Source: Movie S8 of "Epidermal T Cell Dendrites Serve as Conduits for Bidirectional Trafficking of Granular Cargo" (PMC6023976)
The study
The authors label intracellular granules of DETCs, γδ T cells with long cellular projections (dendrites), in the ear skin of living, anaesthetised mice, and use time-lapse confocal microscopy and photobleaching to study how the granules behave without infection or wounding.

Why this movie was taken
It is a photobleaching test on the cell mid-body. A healthy IL2p8-GFP mouse (in epidermis, GFP only in DETCs) received intradermal anti-Vγ5 TCR antibody carrying AF555 six days earlier; the antibody has been internalised. Three separately recorded cells are combined in one frame. The opening view shows GFP coloured by depth (blue apical, red to pink basal). The other view shows AF555 in a "fire" intensity palette (black/blue low, yellow/white high, 0-255), with white cell outlines. White rectangles mark the photobleached areas. The printed clock (min:sec) reads 00:00 in the first frame and 10:20 in the last; the frame interval is not stated for this movie. Scale bar 10 µm.

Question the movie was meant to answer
After the mid-body label is bleached, does fluorescence there change over the following minutes, and how do the remaining labelled granules behave?

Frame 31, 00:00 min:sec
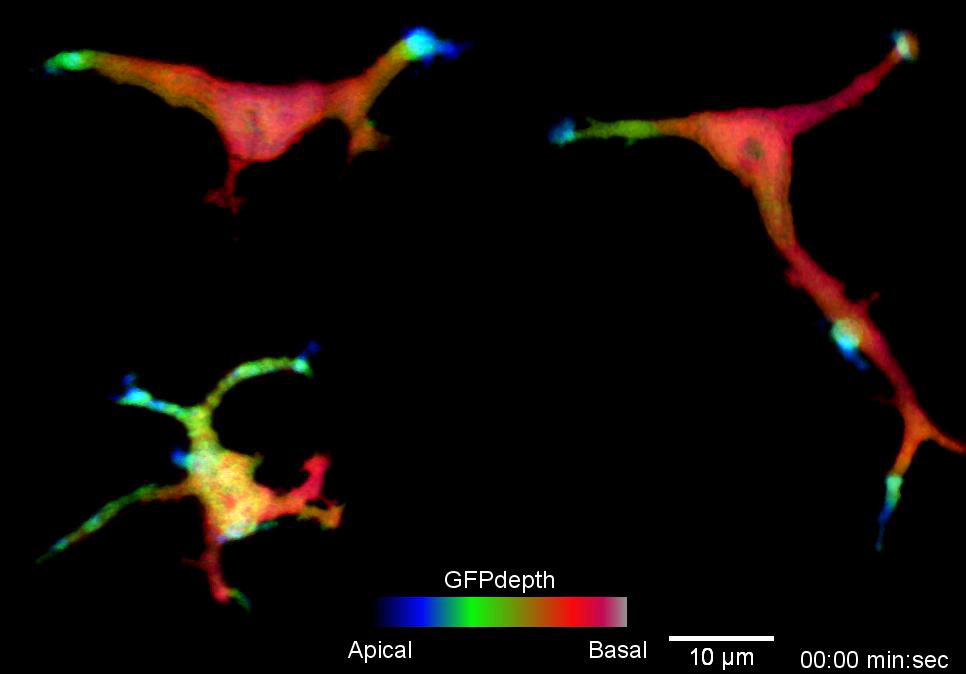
Dendritic epidermal T cells sit among the keratinocytes and survey the healthy epidermis through long projections. In each of these three cells GFP fills the body and dendrites. The two larger cells keep their bodies at basal depth and send most of their main dendrites upward to swollen apical tips; the smaller, more branched cell has an intermediate-depth body with dendrites reaching both ways. In one large cell, a long, mostly basal dendrite bears an apical bulb partway along it. Earlier work found that such apical ends are anchored at keratinocyte tight junctions, where Vγ5 TCR clusters; this view does not show the receptor.

The cells have internalised the AF555 anti-Vγ5 antibody given six days ago, so AF555 now reports granules carrying taken-up antibody, probably with receptor, in endosomal or lysosomal compartments. Bleaching destroys the mid-body dye permanently. With little free antibody likely to remain, returning signal would most plausibly come from unbleached granules moving in from the dendrites, or exchanging label with bleached ones; no return would suggest little traffic over ten minutes.

At time zero the cells look intact and extended, with no sign of rounding. Small GFP-poor patches in the larger bodies may be organelles that exclude cytosolic GFP. Granules and bleached areas are not yet displayed.

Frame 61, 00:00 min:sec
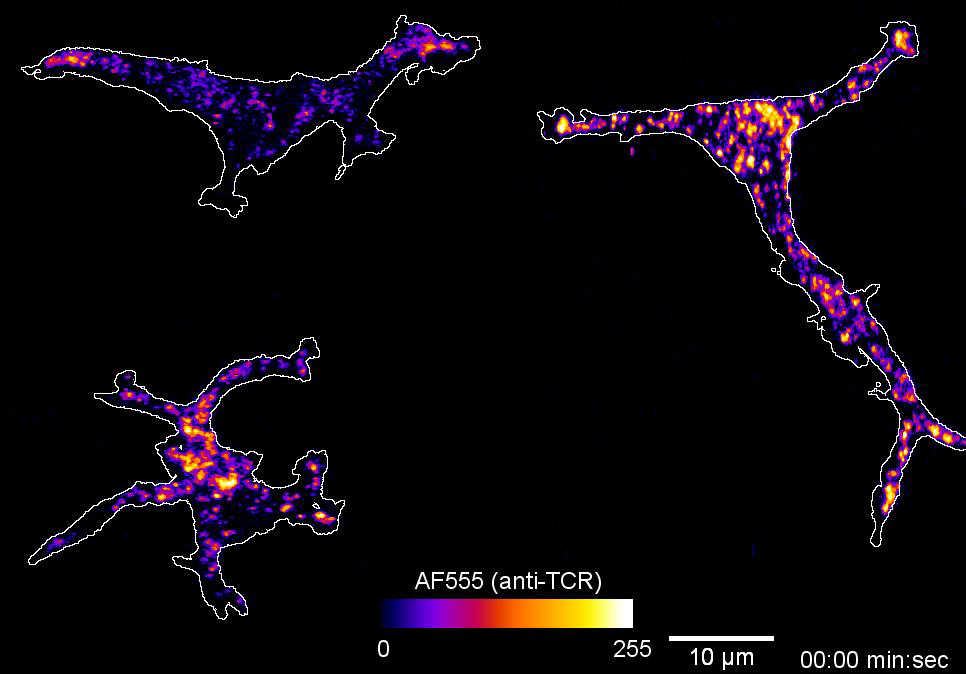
The DETCs hold the internalised anti-Vγ5 antibody in discrete granules spread through both bodies and dendrites. AF555 is punctate, with dark gaps between spots rather than an even cytosolic fill or a continuous surface rim, which fits membrane-bound endosomal or lysosomal compartments.

Each cell distributes this cargo differently. The long-dendrite cell packs bright granules into its basal body and strings others along its dendrites to the tips. The branched cell concentrates them in the part of its body nearest its apical dendrites. The third cell has only faint granules in its body and brighter accumulations at its two apical tips, while its thin basal foot is almost empty. Tip granules might reflect uptake near anchored TCR clusters, but a still view cannot show their origin.

The clock has not advanced and no bleach rectangles are drawn, so this is probably the pre-bleach baseline. Dendritic granules could resupply the mid-body if they travel.

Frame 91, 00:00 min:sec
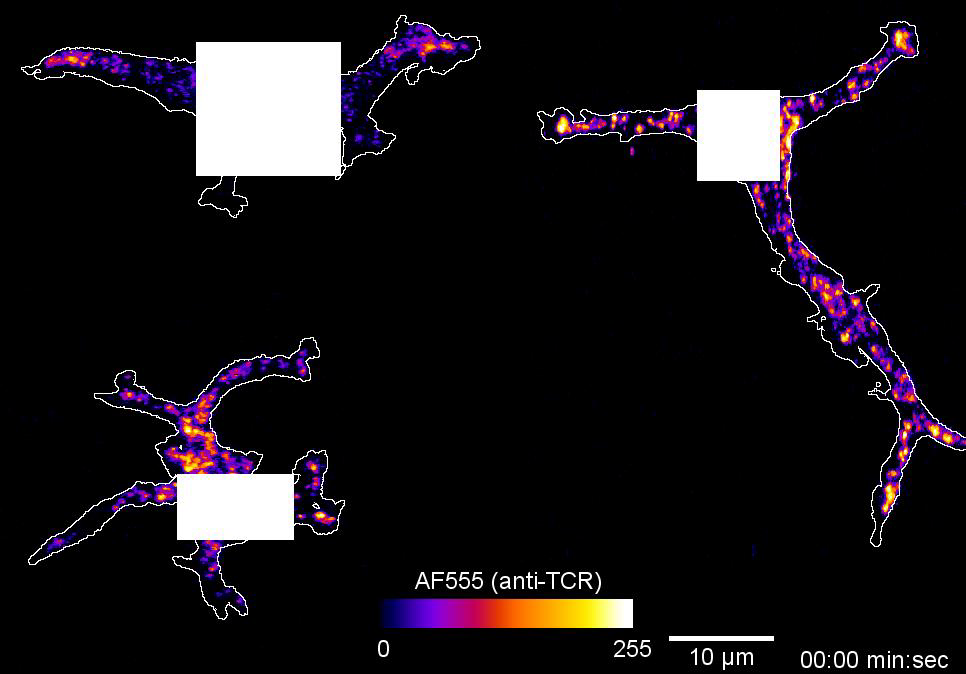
The cells themselves do not change here: the granules outside the boxes keep their positions and brightness and the clock stays at zero. The solid rectangles mark the areas to be bleached and hide what is inside, so loss of AF555 cannot yet be judged.

Their placement sets up the test. Each cell keeps labelled granules on several sides of its target. The long-dendrite cell loses most of its granule-rich body, yet a bright strip remains at the edge where its dendrites meet. The branched cell keeps most of the dense cluster near its apical dendrites, right beside the box. The third cell has most of its faint body targeted, leaving its brighter apical tips several micrometres away.

In many cells, motors carry endosomes at around a micrometre per second, so sustained transport could cross these 6–14 µm boxes well within ten minutes. The third cell's weak baseline will make its recovery hardest to read.

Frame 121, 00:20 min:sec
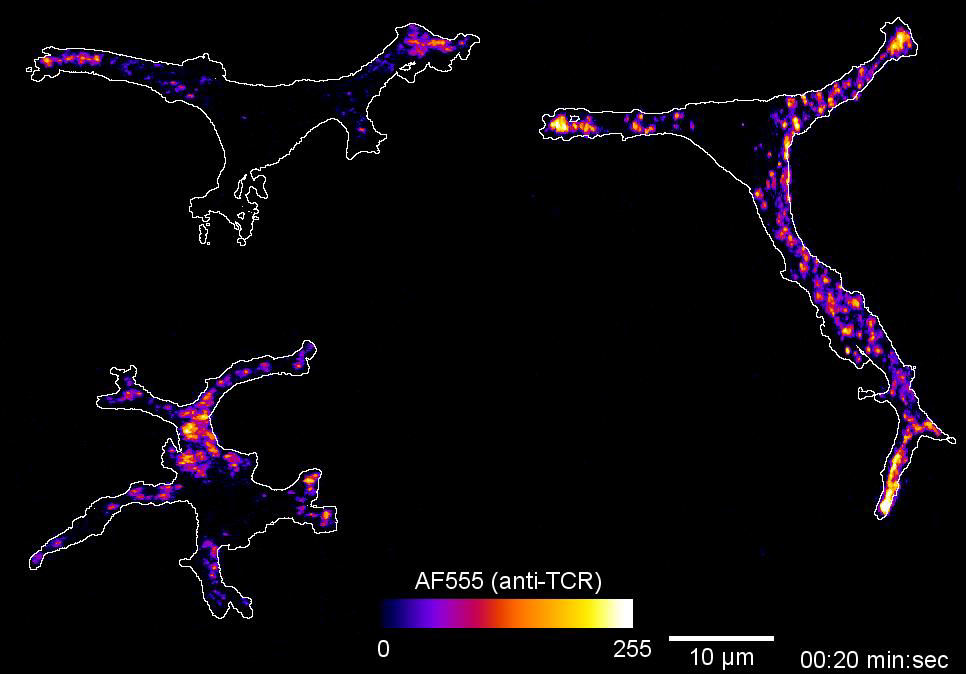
The bleach has removed most AF555 from the mid-bodies, leaving dark zones within continuous cell outlines. None of the DETCs rounds up or withdraws its main dendrites. The sharp borders argue against a freely diffusing label, which would have blurred them, and support antibody confined to granules.

Only a few weak spots lie inside the bleached areas, mostly near their edges. They could be incompletely bleached granules or early arrivals, so recovery cannot yet be claimed.

Outside the boxes, the granules have rearranged. In the long-dendrite cell, gaps have opened along the dendrite beside the bleached body, while label is denser at its tip and at the end of the long dendrite, which has shortened by a few micrometres. Short-range transport probably contributes, though local shape or focus changes could also concentrate the signal.

The third cell's basal foot now has a ragged, broken outline; this may be remodelling or dim GFP falling near the outlining threshold.

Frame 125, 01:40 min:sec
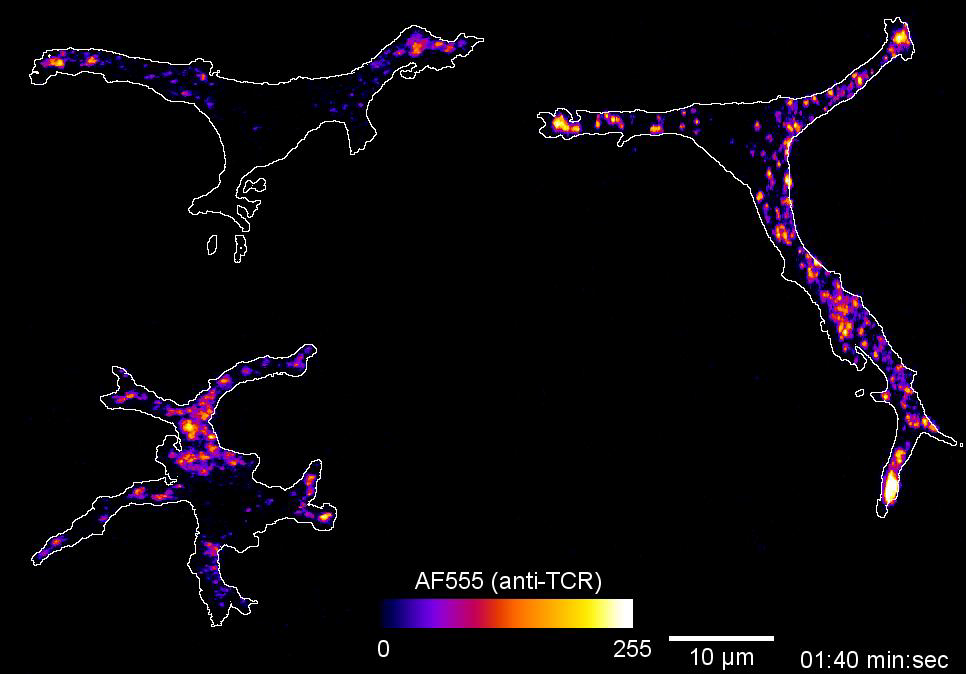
The DETCs are starting to return labelled granules to their bleached bodies, but only a few and mainly at the margins. In the long-dendrite cell, distinct AF555 spots sit about 1–1.5 µm inside the cleared zone from 00:40, beside the granule-rich strip where its dendrites meet. From the side dendrite, a pair of weaker spots appears 2–3 µm inside at 01:00 and is gone 20 s later, while most of the body stays dark. Discrete spots, rather than an even haze, favour whole granules moving in over dye exchange. The branched cell and the third cell gain only scattered faint spots.

At about 1 µm/s, uninterrupted transport would have crossed these bodies by now. The brief incursion suggests short, interrupted or back-and-forth runs, though a move out of focus would look the same and individual paths cannot be followed at this sampling.

Unbleached granules also regroup. In the long dendrite's bulb they draw into a tighter cluster, and near its far end an elongated streak condenses into one very bright mass, leaving the extreme tip nearly empty. Local transport and clustering, perhaps with some fusion, could produce this; the dendrite itself barely changes length.

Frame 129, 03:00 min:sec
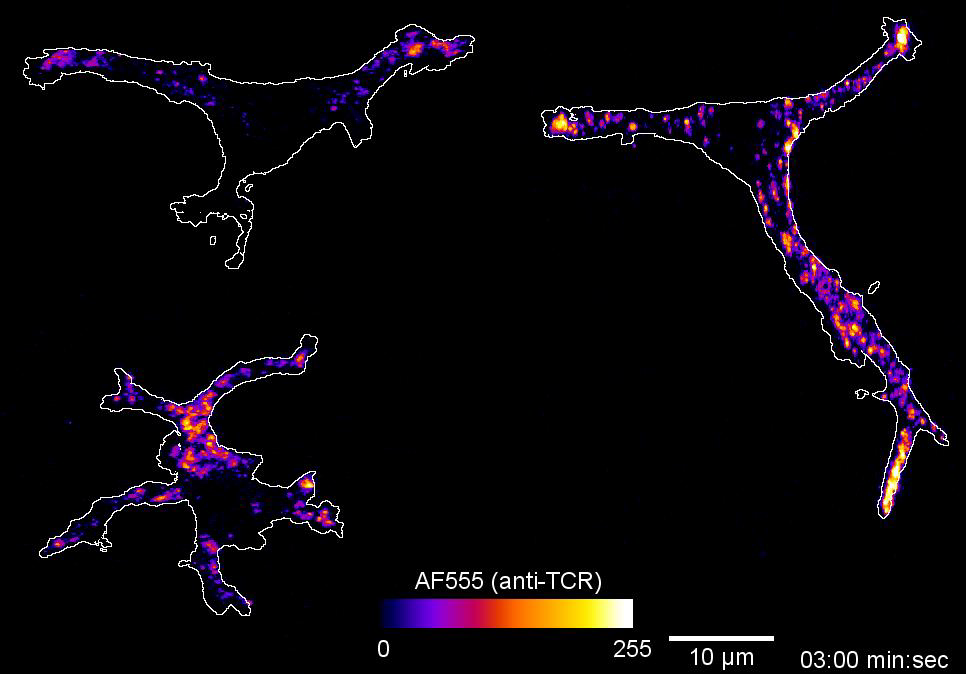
The long-dendrite cell keeps its granules moving without delivering many into the bleached mid-body. Along its side dendrite, the leading granules advance about 1-2 µm toward the body within the first 20 s, then hover there. The granules beside the dendrite junction hold their front and partly line up along the body's curved edge, probably following cytoskeletal tracks. The centre of its body stays dark, and the other two bodies show only faint, scattered spots. Back-and-forth movement therefore fits better than a steady flow inward.

The bright mass at the end of the long dendrite steadily spreads into a streak about 8 µm long and refills the extreme tip. This weakens the earlier suggestion of fusion: much of the condensation was reversible clustering. Granules in the bulb also loosen, then regroup.

The third cell's apical tip label spreads and dims, while its basal foot outline rejoins and extends a side lobe, favouring remodelling of a thin foot over lasting loss.

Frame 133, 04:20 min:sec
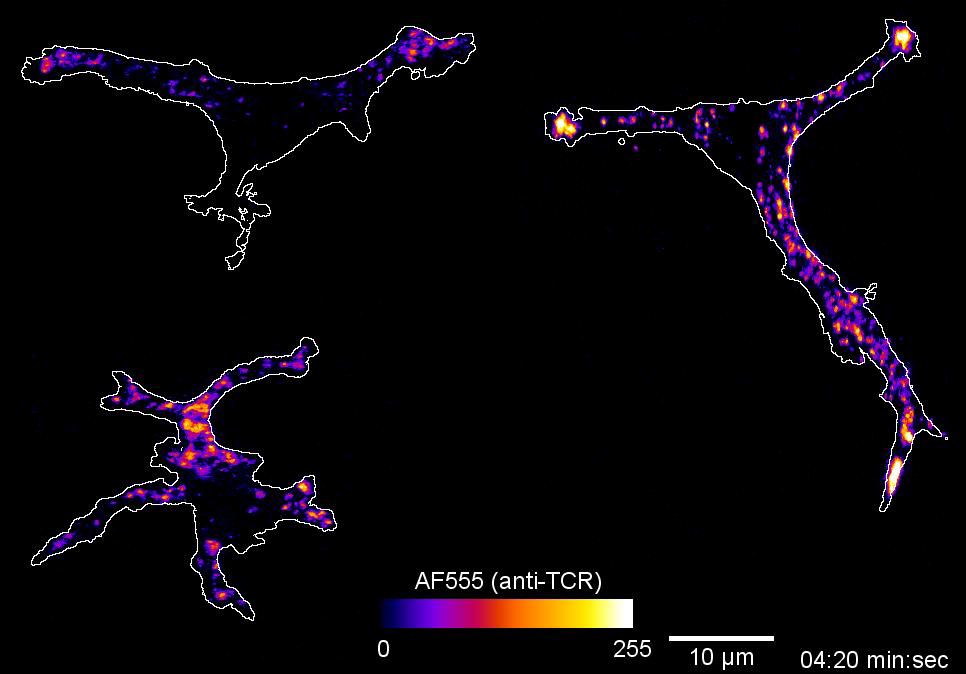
The DETCs keep shuffling granules along their dendrites, with only slight refilling of their bleached bodies. In the long-dendrite cell, both granule fronts hover about where they were: a small group gathers at the mouth of the side dendrite, and the leading spots beside the dendrite junction still form a nearly straight edge to the dark centre. Such a sharp edge over four minutes after bleaching argues for confined or back-and-forth movement with little mixing across the body.

The branched cell now gains its first clear spots. From 03:20 a few granules brighter than before sit about 3 µm inside its bleached area, on the side facing its basal dendrites, and signal there rises from about 3% to 7–8% of the pre-bleach level. They probably came from those dendrites, though no path is resolved.

In the long-dendrite cell, label becomes denser at the ends of both short dendrites while their shafts thin out, suggesting some outward transport. Near the end of the long dendrite, the streak condenses again into one compact mass and a second near the fork, again vacating the extreme tip. This repeat supports reversible clustering.

The branched cell extends one dendrite by about 1 µm, and the third cell keeps reshaping its unlabelled basal foot, so both remain active.

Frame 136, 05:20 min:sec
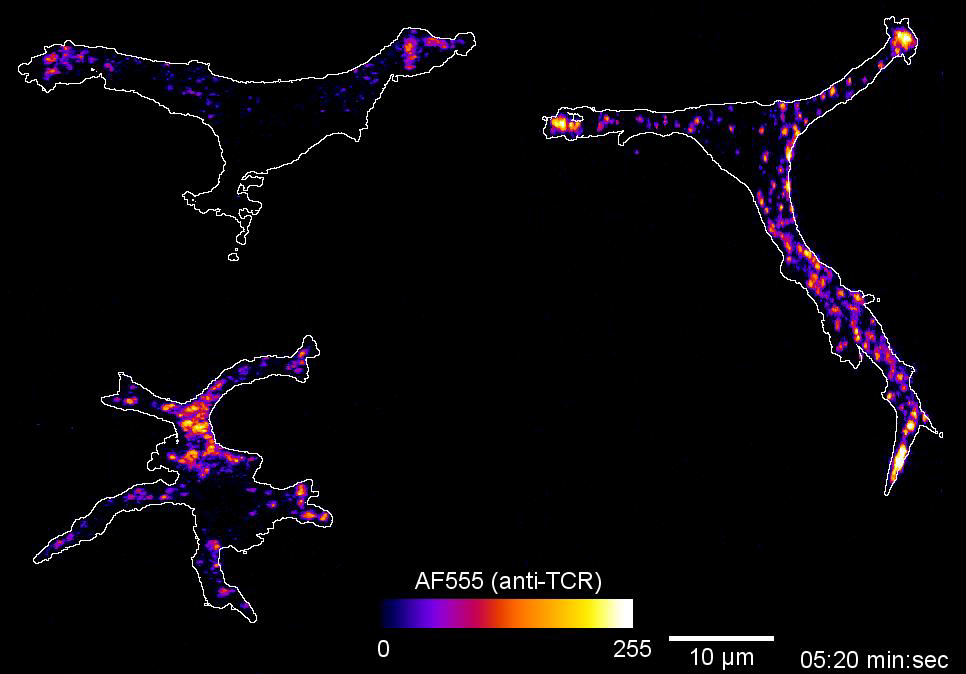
The long-dendrite cell now lets a few individual granules into the dark part of its body. At 04:40 one AF555 spot appears deep in the lower body and is gone 20 s later. The group at the mouth of its side dendrite then breaks up, and by 05:00 isolated spots lie about 3 µm in, midway across the gap toward the granules by the dendrite junction. They are still scattered there at 05:20. The separation noted earlier is therefore leaky, but the lower part of the body stays almost dark and total signal does not clearly rise. Sparse spots fit occasional longer runs by whole granules, although these could also be dim granules coming into focus.

The end of the long dendrite shortens by about 1.5 µm, and its bright mass shifts toward the fork by a similar distance. Granules there are probably carried with the retracting tip, so not all of this movement need be motor transport.

The branched cell keeps several distinct spots in its bleached area, at about a tenth of the original signal, so it recovers about as much as the long-dendrite cell. The third cell's body gains only faint spots. Five minutes after bleaching, refilling remains slow in all three cells.

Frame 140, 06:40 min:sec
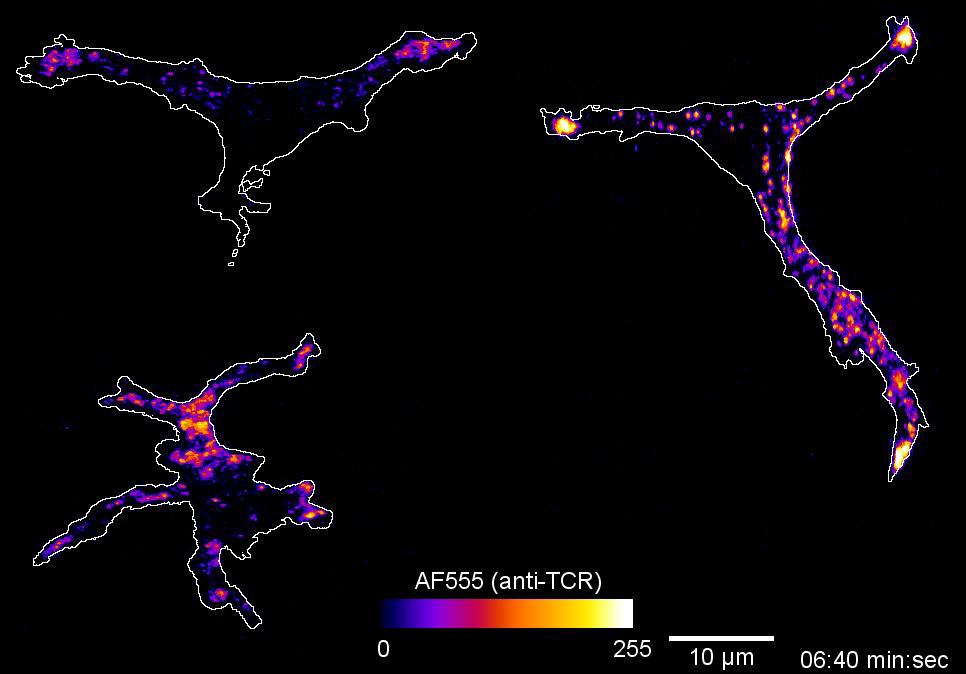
The long-dendrite cell keeps gathering granules at its dendrite ends and bulb, with little net resupply to its bleached mid-body. At the tip of the side dendrite, separate bright spots merge into one compact, very bright mass, and by 06:40 the shaft beside it is nearly clear. In the bulb, granules draw into a rounded cluster while the label just upstream, toward the body, thins out. Both fit local transport and clustering, possibly reversible as at the far end.

Scattered spots still reach the upper mid-body, but they rearrange without increasing clearly, and the lower part stays dark. Granules next to the dendrite junction now form two loose rows parallel to the curved cell edge, strengthening the idea that they follow cytoskeletal tracks, probably microtubules.

The far tip withdraws about another 1 µm and its small side branch also shortens, keeping the bright mass close to the end.

In the branched cell a few distinct granules now lie near the middle of the bleached area, not just at its edges, although its total signal stays near a tenth of the original. The third cell has more faint specks but no clear gain in signal, while its foot lobe draws in. Recovery stays slight in both.

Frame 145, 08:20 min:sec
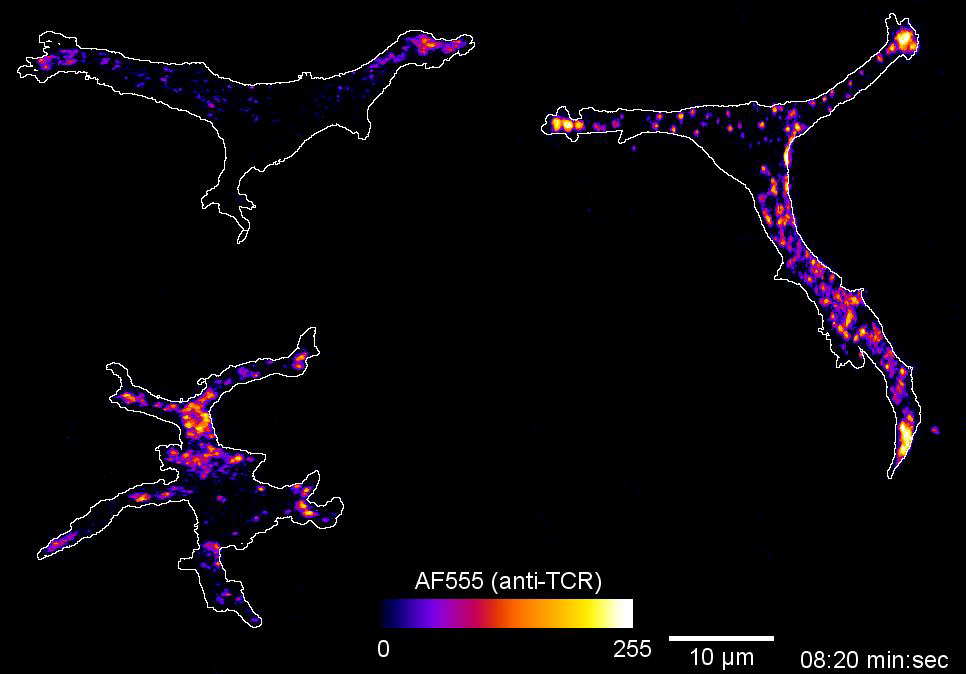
The long-dendrite cell now loosens some of its end clusters, while the upper part of its bleached body holds a few more spots without a clear gain in total signal. At the side dendrite's tip, the compact mass opens into about three spots in a row, showing that much of its merging was clustering rather than fusion. More spots dot the side dendrite's base and upper body, a few reaching slightly deeper, while the lower body stays dark. Supply is not one-way: the inner of the two granule rows draws back about 2 µm toward the long dendrite, as the row along the curved edge holds.

At the far end, the bright mass moves about 2 µm toward the fork although the tip, after briefly extending, ends almost where it began. This shift therefore cannot be simple carriage by retraction, and probably involves active transport. The small side branch disappears from the outline.

The third cell's faint spots spread from its flanks toward mid-body. The branched cell keeps its scatter of distinct spots with no net gain, but extends new short protrusions.

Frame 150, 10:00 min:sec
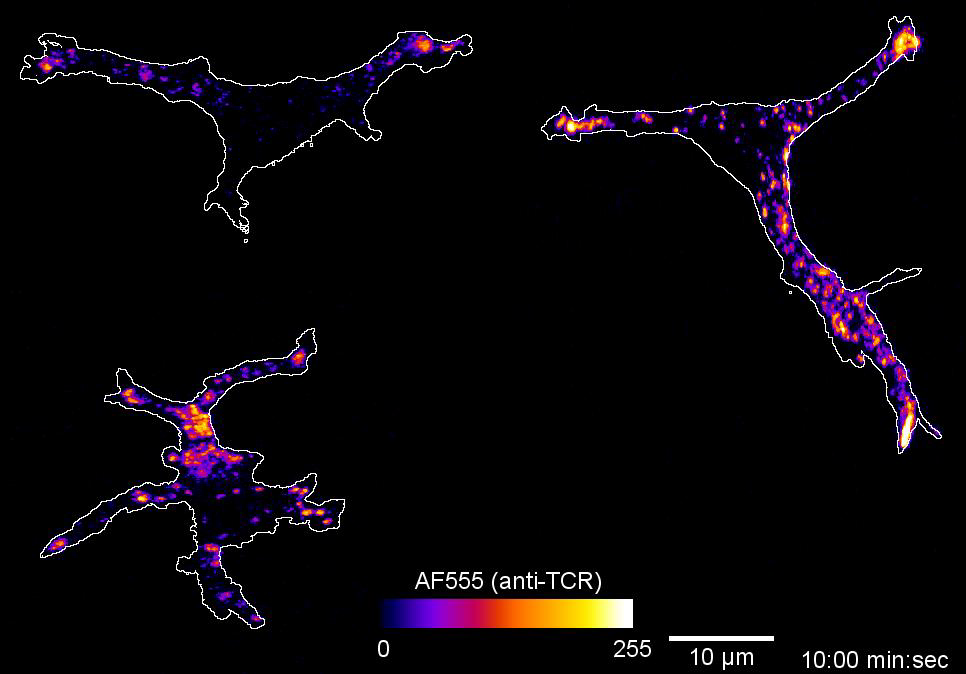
The long-dendrite cell sends out a thin process from the basal edge of its shaft, opposite the apical bulb, growing steadily from a short nub to about 6 µm (roughly 3.5 µm/min) with no clear granules inside. A short spike stood at this site before bleaching, and small spikes or outline fragments have come and gone there since, so this is probably renewed outgrowth from an active site, and part of it may have been too thin or dim to outline earlier. Such rapid, slender growth is probably actin-driven and shows that protrusion need not bring this cargo along at once.

At its far end, the tip withdraws about 2 µm, taking up the vacated end until the bright mass nearly fills it. The small side branch reappears, and an AF555 spot lay outside the outline there at 08:20, so the branch had probably thinned or dimmed below the outlining threshold rather than been lost.

Granules keep shuttling: the side-tip cluster strings out a few micrometres toward the body, while those by the dendrite junction push briefly upward, then fall back. The upper mid-body gains no more spots and the lower part stays dark. The branched cell keeps its few distinct spots and the third cell remains sparse, although its dendrite granules brighten locally. Ten minutes of active movement has thus given only slight recovery.

